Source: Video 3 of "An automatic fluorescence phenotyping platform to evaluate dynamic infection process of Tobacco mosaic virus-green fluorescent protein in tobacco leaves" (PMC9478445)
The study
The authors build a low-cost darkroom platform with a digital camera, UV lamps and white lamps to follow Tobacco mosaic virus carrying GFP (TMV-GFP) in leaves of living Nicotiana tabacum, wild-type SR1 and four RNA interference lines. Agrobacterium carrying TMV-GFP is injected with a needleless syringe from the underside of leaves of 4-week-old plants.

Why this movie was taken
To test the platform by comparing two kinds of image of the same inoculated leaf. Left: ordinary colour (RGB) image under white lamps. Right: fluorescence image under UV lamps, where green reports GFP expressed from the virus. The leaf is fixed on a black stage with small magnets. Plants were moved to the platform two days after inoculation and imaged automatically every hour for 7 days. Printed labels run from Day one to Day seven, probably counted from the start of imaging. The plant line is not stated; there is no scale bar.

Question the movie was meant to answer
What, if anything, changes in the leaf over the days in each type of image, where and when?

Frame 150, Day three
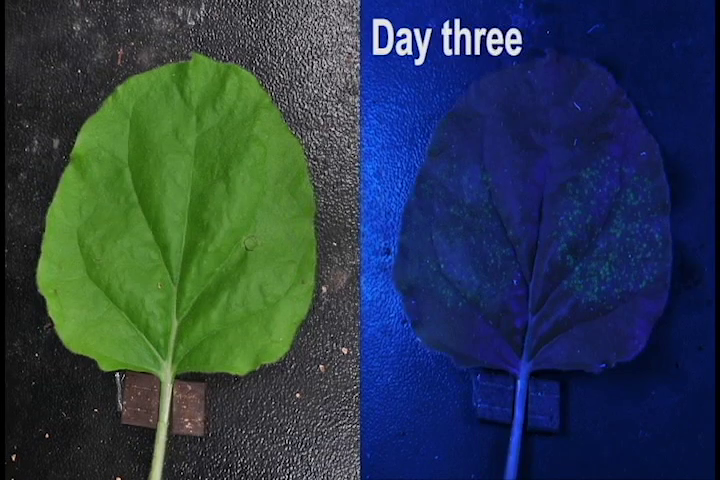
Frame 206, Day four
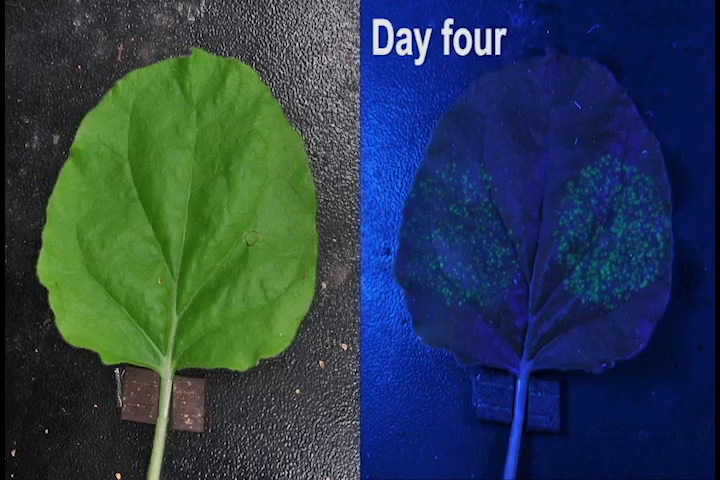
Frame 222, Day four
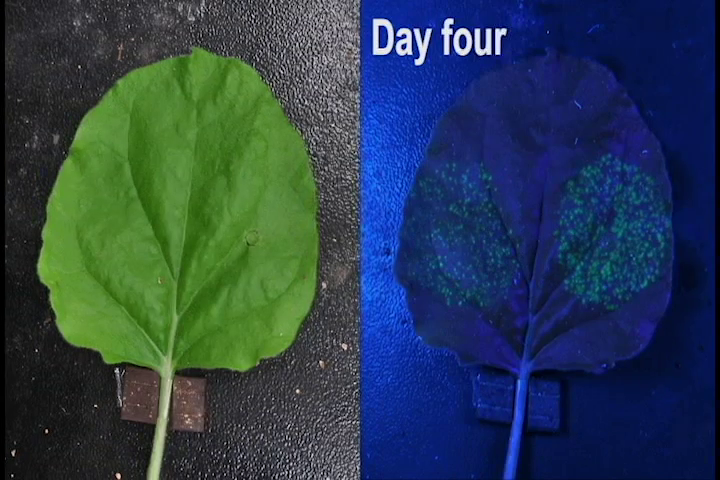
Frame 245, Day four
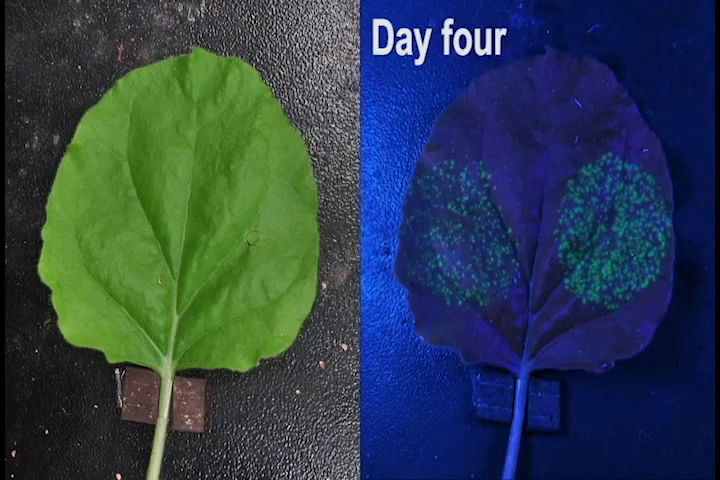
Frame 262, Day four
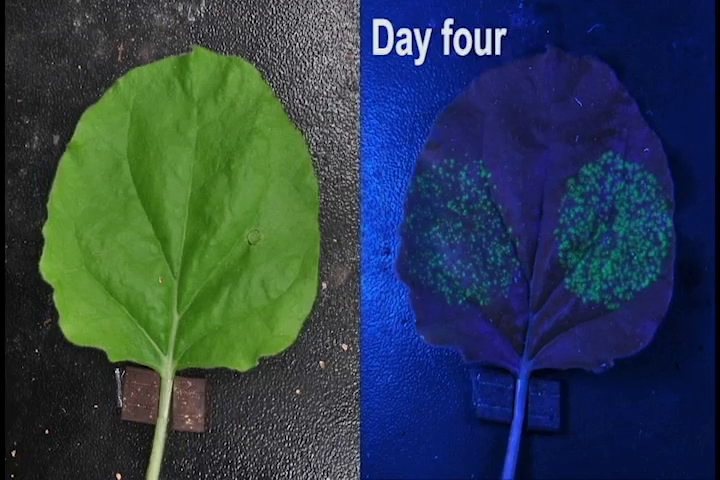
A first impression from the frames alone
Infection foci stay separate for days and seem to stop at a similar small size. Seen: foci of the opposite half are recognisable from Day two or three. They brighten and broaden in place, and many remain small discs of similar width with dark gaps between them on Day seven. Gain is small over the last frames. Known: TMV moves between mesophyll cells through plasmodesmata and reported steps take hours to a day or so, so several days of free spread should merge close neighbours. Inference: radial spread is slow or becomes restricted while GFP in infected cells keeps rising, as if local movement and viral output are uncoupled. RNA silencing at the focus edge, closing plasmodesmata in maturing mesophyll, exclusion between neighbouring infections, or the GFP burden on the vector could each do this. The line is not stated, so an RNAi genotype could also matter.

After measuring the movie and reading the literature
Most measured virus spots keep growing
On the slower half of a virus-infected tobacco leaf the glowing spots stay distinct for days, but 20 of 21 spots measured at the edge of that field became wider after Day four, and 14 of 21 were still wider at the end than late on Day six, so a general early stop is not seen.

The test that would prove virus spread, a movement-deficient virus or cell outlines, cannot be run on this film. What can be tested is whether spots stop widening, and as a group they do not.

The first reader's description is partly right. Foci of the slow half are visible from Day two or three, and dark gaps persist on Day seven. At the end 58% of this field lies above half its own bright level, against 90% in the ringed half.

I followed unique foci at the field margins and measured outward half-width relative to each one's own peak. Between frames 244 and 449, 20 of 21 slow-half foci and 31 of 31 ringed-half foci widened by more than half a pixel; from frame 300, 20 of 21 and 29 of 31 did. The slow-half median goes from 1.75 to 3.75 px. Its earlier flat stretch lies close to the 1.25 px width of static specks, so it cannot show arrest.

Several results go against a simple growth story. After frame 382 only 14 of 21 slow-half and 19 of 31 ringed-half foci still widen clearly. In the last 30 frames the slow-half slope is zero with a wide interval, -0.60 to 1.58 px per day, which shows nothing either way. Gaps still hold only 0.30 of neighbouring peak signal, and the outer contour of the ringed field hardly moves. A late slowing of some foci is therefore open, but it is about as common in the ringed half.

Brightening alone does not explain the widening. Scaled at fixed size to its own final brightness, a focus falls short of the observed width by more than half a pixel in 19 of 21 and 31 of 31 cases. Mean slow-half signal rises from 42 to 71 between frames 360 and 449, so gain is not small.

The simplest reading is ordinary local spread in a half that lags by 1.2 to 2 label days, depending on the measure. Cause of the lag is untested. The crowded interior was not counted focus by focus.

In Video 4 median widths rise to the end in mutant-1 and mutant-3 and merge in the other panels. The source paper reports rising area that settles after 130 h in averaged lines, and foci that enlarge and join, but does not measure this leaf. Comparing TMV-GFP spot area on opposite leaf halves is standard. Little is left as new.

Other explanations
1. General arrest with rising GFP (first reader): predicts constant normalised width; against, 20 of 21 L foci wider at 449 than at 300. For, 7 of 21 not wider after 382. Arrest of the whole field before Day six about 2%; slowing or arrest in some foci on Days six-seven about 10%, not excluded.
2. Fixed discs that only brighten, with a camera tone curve or blur giving false growth: 2 of 21 L and 0 of 31 R fit the null within 0.5 px or less; widening survives assumed sRGB linearisation (19 of 21, 31 of 31). True camera curve unknown. About 4%.
3. Later-lighting primary cells around early ones, no spread: marginal outward growth speaks against; the small advance of the R contour (1.6 px) speaks for. Not tested; needs movement-deficient virus. About 9%.
4. Exclusion between neighbouring foci or silencing holding seams dark: consistent with gap ratio still 0.30 at the end; untestable in one colour.
5. RNAi genotype: cannot by itself make two halves of one leaf differ (inference), but could set the pace of both.

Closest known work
Nearest: PMC9227848 (opened, passages). Same: TMV-GFP agroinfiltrated in N. benthamiana, opposite leaf halves compared, foci under a UV lamp at 4 and 8 dpi, spot area read as cell-to-cell movement. Differs: deliberate treatment, end-point areas, no hourly widths. Left as new here: only a per-focus width time course on one unreplicated leaf, a measurement rather than a new effect.
PMC9478445 (source, opened): same platform; area and brightness per line, no per-focus widths.
PMC10454303 (opened, passages): TMV:GFP foci size classes at 4 days, reduced by RGP1-3, with raised plasmodesmal callose for RGP1 and 2.
PMC3937225 (opened, passages): Tobacco etch virus, aggregation of infected cells limits spread; different virus, flow cytometry; best model did not need superinfection exclusion.
PMC3789768 (abstract only): Turnip mosaic virus, primary and secondary infected cells told apart; the control missing here.

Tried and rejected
Median all-direction half-width: inflated by neighbours. Field-contour radius: L values fall from 80 to 61 px as foci appear, no drift correction; weak guide. First marginal set: included static specks. Second set (22 of 23, 36 of 36): double-counted tracks, replaced by unique foci. First width script returned nothing. Fixed-threshold area: mixes brightness with size. L relative area before about frame 268 (0.49 falling to 0.35) is dominated by haze. Video 4 widths above about 8 px are merged patches or the 14 px ceiling.

